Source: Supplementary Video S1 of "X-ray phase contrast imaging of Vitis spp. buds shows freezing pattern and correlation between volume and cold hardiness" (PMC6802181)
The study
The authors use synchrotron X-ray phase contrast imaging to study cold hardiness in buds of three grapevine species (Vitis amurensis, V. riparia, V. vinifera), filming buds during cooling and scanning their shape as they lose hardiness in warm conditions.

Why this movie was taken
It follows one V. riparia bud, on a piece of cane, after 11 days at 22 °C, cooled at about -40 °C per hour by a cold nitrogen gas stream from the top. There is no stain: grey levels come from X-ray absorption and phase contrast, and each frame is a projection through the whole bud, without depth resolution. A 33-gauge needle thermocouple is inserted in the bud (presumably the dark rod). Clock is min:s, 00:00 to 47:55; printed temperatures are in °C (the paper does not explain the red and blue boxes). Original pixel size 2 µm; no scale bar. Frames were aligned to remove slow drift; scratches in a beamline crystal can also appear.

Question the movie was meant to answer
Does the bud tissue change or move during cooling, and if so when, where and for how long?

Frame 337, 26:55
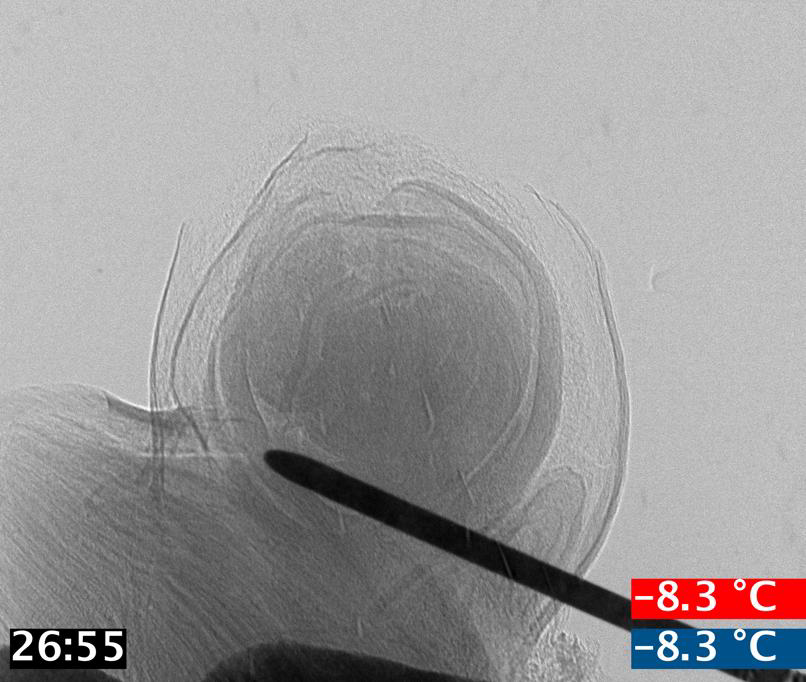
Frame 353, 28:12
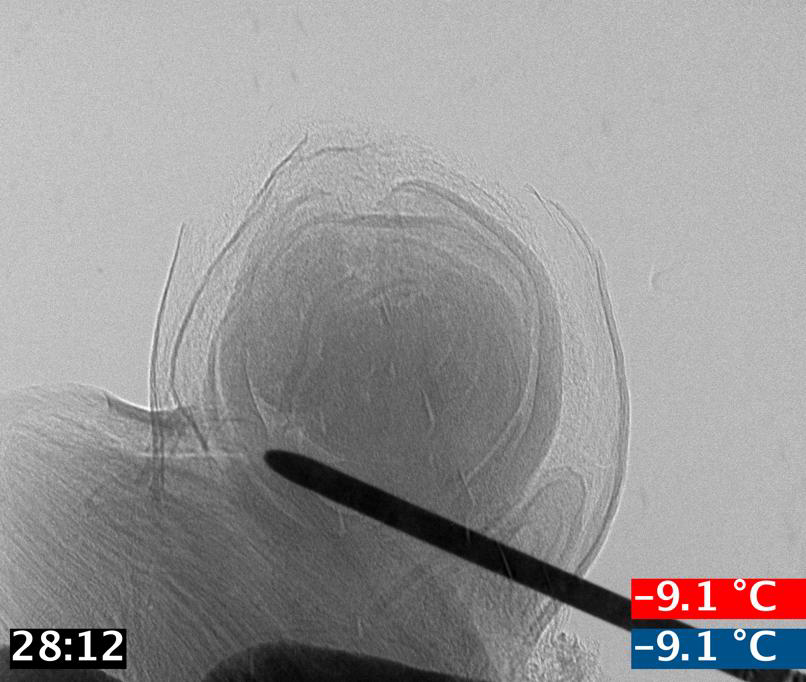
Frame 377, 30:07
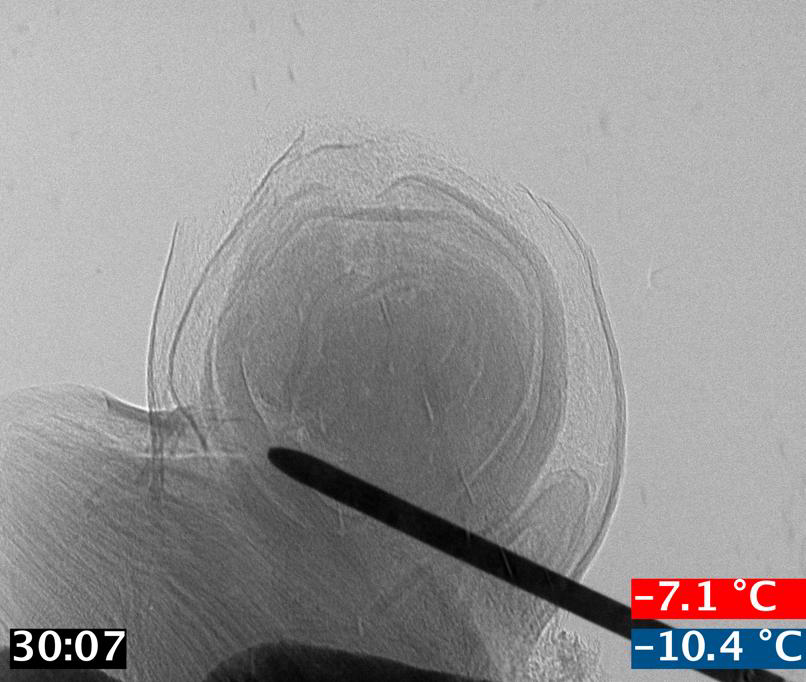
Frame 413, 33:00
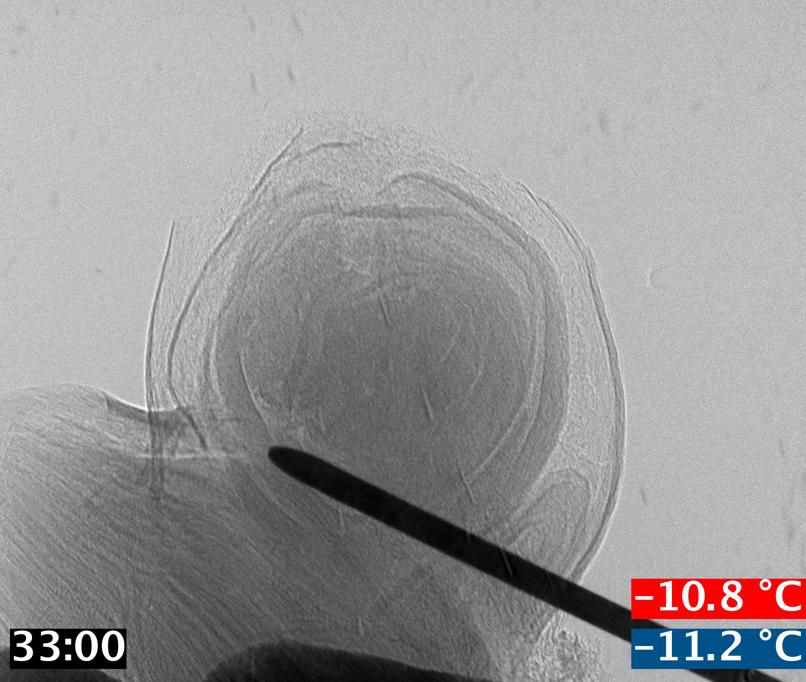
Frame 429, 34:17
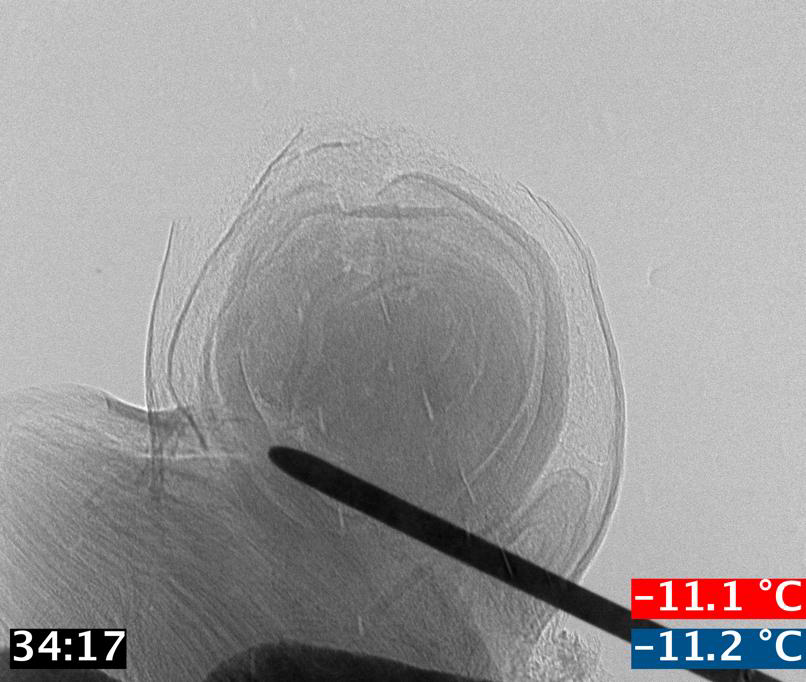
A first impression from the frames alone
The primary bud keeps swelling for minutes after the heat peak. Frames: the reading peaks at 29:10 (about frame 365), yet the tip is at about 45 µm at 30:07 and reaches 60-70 µm only around 31:30-32:00, while the needle is already back near the other readout. Inference: after fast ice spread, growth is probably limited by heat removal. Slow release of strain between stiff layers, or water moving to existing ice, could also prolong it. The final stretch, after most of the heat has gone, best separates these explanations.

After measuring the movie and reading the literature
Grape bud swells on after its heat peak
One freezing grape bud kept swelling for about two and a half minutes after its temperature peaked, as its authors had already reported, and its tip rose roughly in step with the heat the bud had shed; the cause is not proven.

The cause of the late swelling could not be tested directly: raw temperatures, a second needle and other cooling rates are all missing. What can be said rests on one V. riparia bud, with one V. amurensis and one V. vinifera bud for comparison.

A supercooled V. riparia bud freezes at about -9.4 °C, warms for under half a minute and then cools again. It goes on swelling after that peak. At the printed peak (frame 365) the tip had made 34% of its 8.8-pixel rise and the width 20% of its gain; tip motion reached 90% at frame 389.5 and 95% at 397.5. The flanks move apart and all 66 tiles together give about 6% more projected area against 0.04% noise. Alignment shifted at the event but a shift cannot mimic expansion. The outer right scale moves inward, so it is the primary bud that swells.

The printed temperature is a coarse version of the smooth curve in Fig. 6d, which by my reading starts about 10-15 s earlier, although the paper's text agrees with the label. The lag survives either clock.

The heat left in the bud after the peak suggests that ice growth waits on cooling. Excess temperature integrated from Fig. 6d matches the tip to 1.5% RMS without a time shift, as expected if only about a tenth of the water can freeze at once (inference from the balance in PMC5024006). The reader's refuting condition, heat release lasting as long as the motion, would in fact favour this idea. But one trace of three fits this closely: core leads, width lags, and the top tiles lag clearly. A single exponential does nearly as well. Strain release and water movement remain untested.

All three buds swell beyond their heat peak, V. vinifera only faintly. In V. amurensis the whole bud departs from proportionality: 81% of the needle's excess heat by 30 frames, 43% of area growth, although its inner tiles keep roughly in step. The order, centre then rim then top, holds in both buds with large motion. Heat limitation and an outward front probably act together.

The lag is not new. The source paper says that freezing lasts longer 'even as the downward trend in the temperature measurements has resumed', times it from 28:41 to about 34:00 and plots it in Fig. 6. Distension on freezing was imaged earlier in insects. What remains is a displacement curve and a rough heat comparison: useful detail of an ordinary, reported result.

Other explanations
1. Outward ice front delayed from tissue to tissue, limited by spread rather than heat; the paper's own reading (ice propagation). For: inner, outer, top order in 2 of 2 buds with large motion; V. amurensis lag; top tiles lag in V. riparia. Against: tip needs no lag on the heat integral. About 0.2 as main cause; it may act together with heat limitation.
2. Slow strain release between stiff layers. For: flanks speed up at frames 371-379, after the peak. Against: motion ends with the heat tail. About 0.08. Untested.
3. Water moving to existing ice. It also releases heat, so temperature cannot separate it. About 0.07. Untested.
4. Alignment artefact or needle push. Scratches shift about 3 px in x and up to 3 px in y at the event and the needle rotates, so some motion is of the whole sample. Rejected as the cause of swelling: the flanks diverge and areal strain does not depend on translation.
5. Label timing error. Partly true (coarse printed curve, perhaps 10-15 s late) but it does not remove the lag.

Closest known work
PMC6802181 (source, opened): nearest; the same lag in the same bud, attributed to ongoing ice propagation. Left as new: only a displacement curve and a rough heat-integral comparison.
PMC2788418 (opened in passages): freezing insect larvae by synchrotron X-rays; distension, displacement, duration depending on size and supercooling point. Differs: insects, area compared before and after only.
PMC5024006 (opened in passages): heat balance limits first ice to 3-8%, more freezing as heat leaves; xylem, by sound.
PMC6521125 (opened in passages): infrared, bud tissue freezes within seconds. The source paper disputes this; fast spread then slow bulk freezing would reconcile them (inference).
PMC5725666 (opened in passages): supercooled spruce buds; nothing on displacement in what I read.

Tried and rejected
- First automatic reading of the red box failed, fixed; first tracking script failed on a library option.
- Vertical tracks of the outer scales discarded: they jump by several pixels along featureless edges.
- Printed red values rejected for the V. riparia heat test (nearly piecewise linear); for V. amurensis and V. vinifera I had only nine and thirteen printed readings, interpolated, so those heat fractions are rough.
- Single exponentials: time constants 78 s (tip), 57 s (core), 63 s with late start (width); not able to separate mechanisms.
- V. vinifera heat comparison inconclusive.

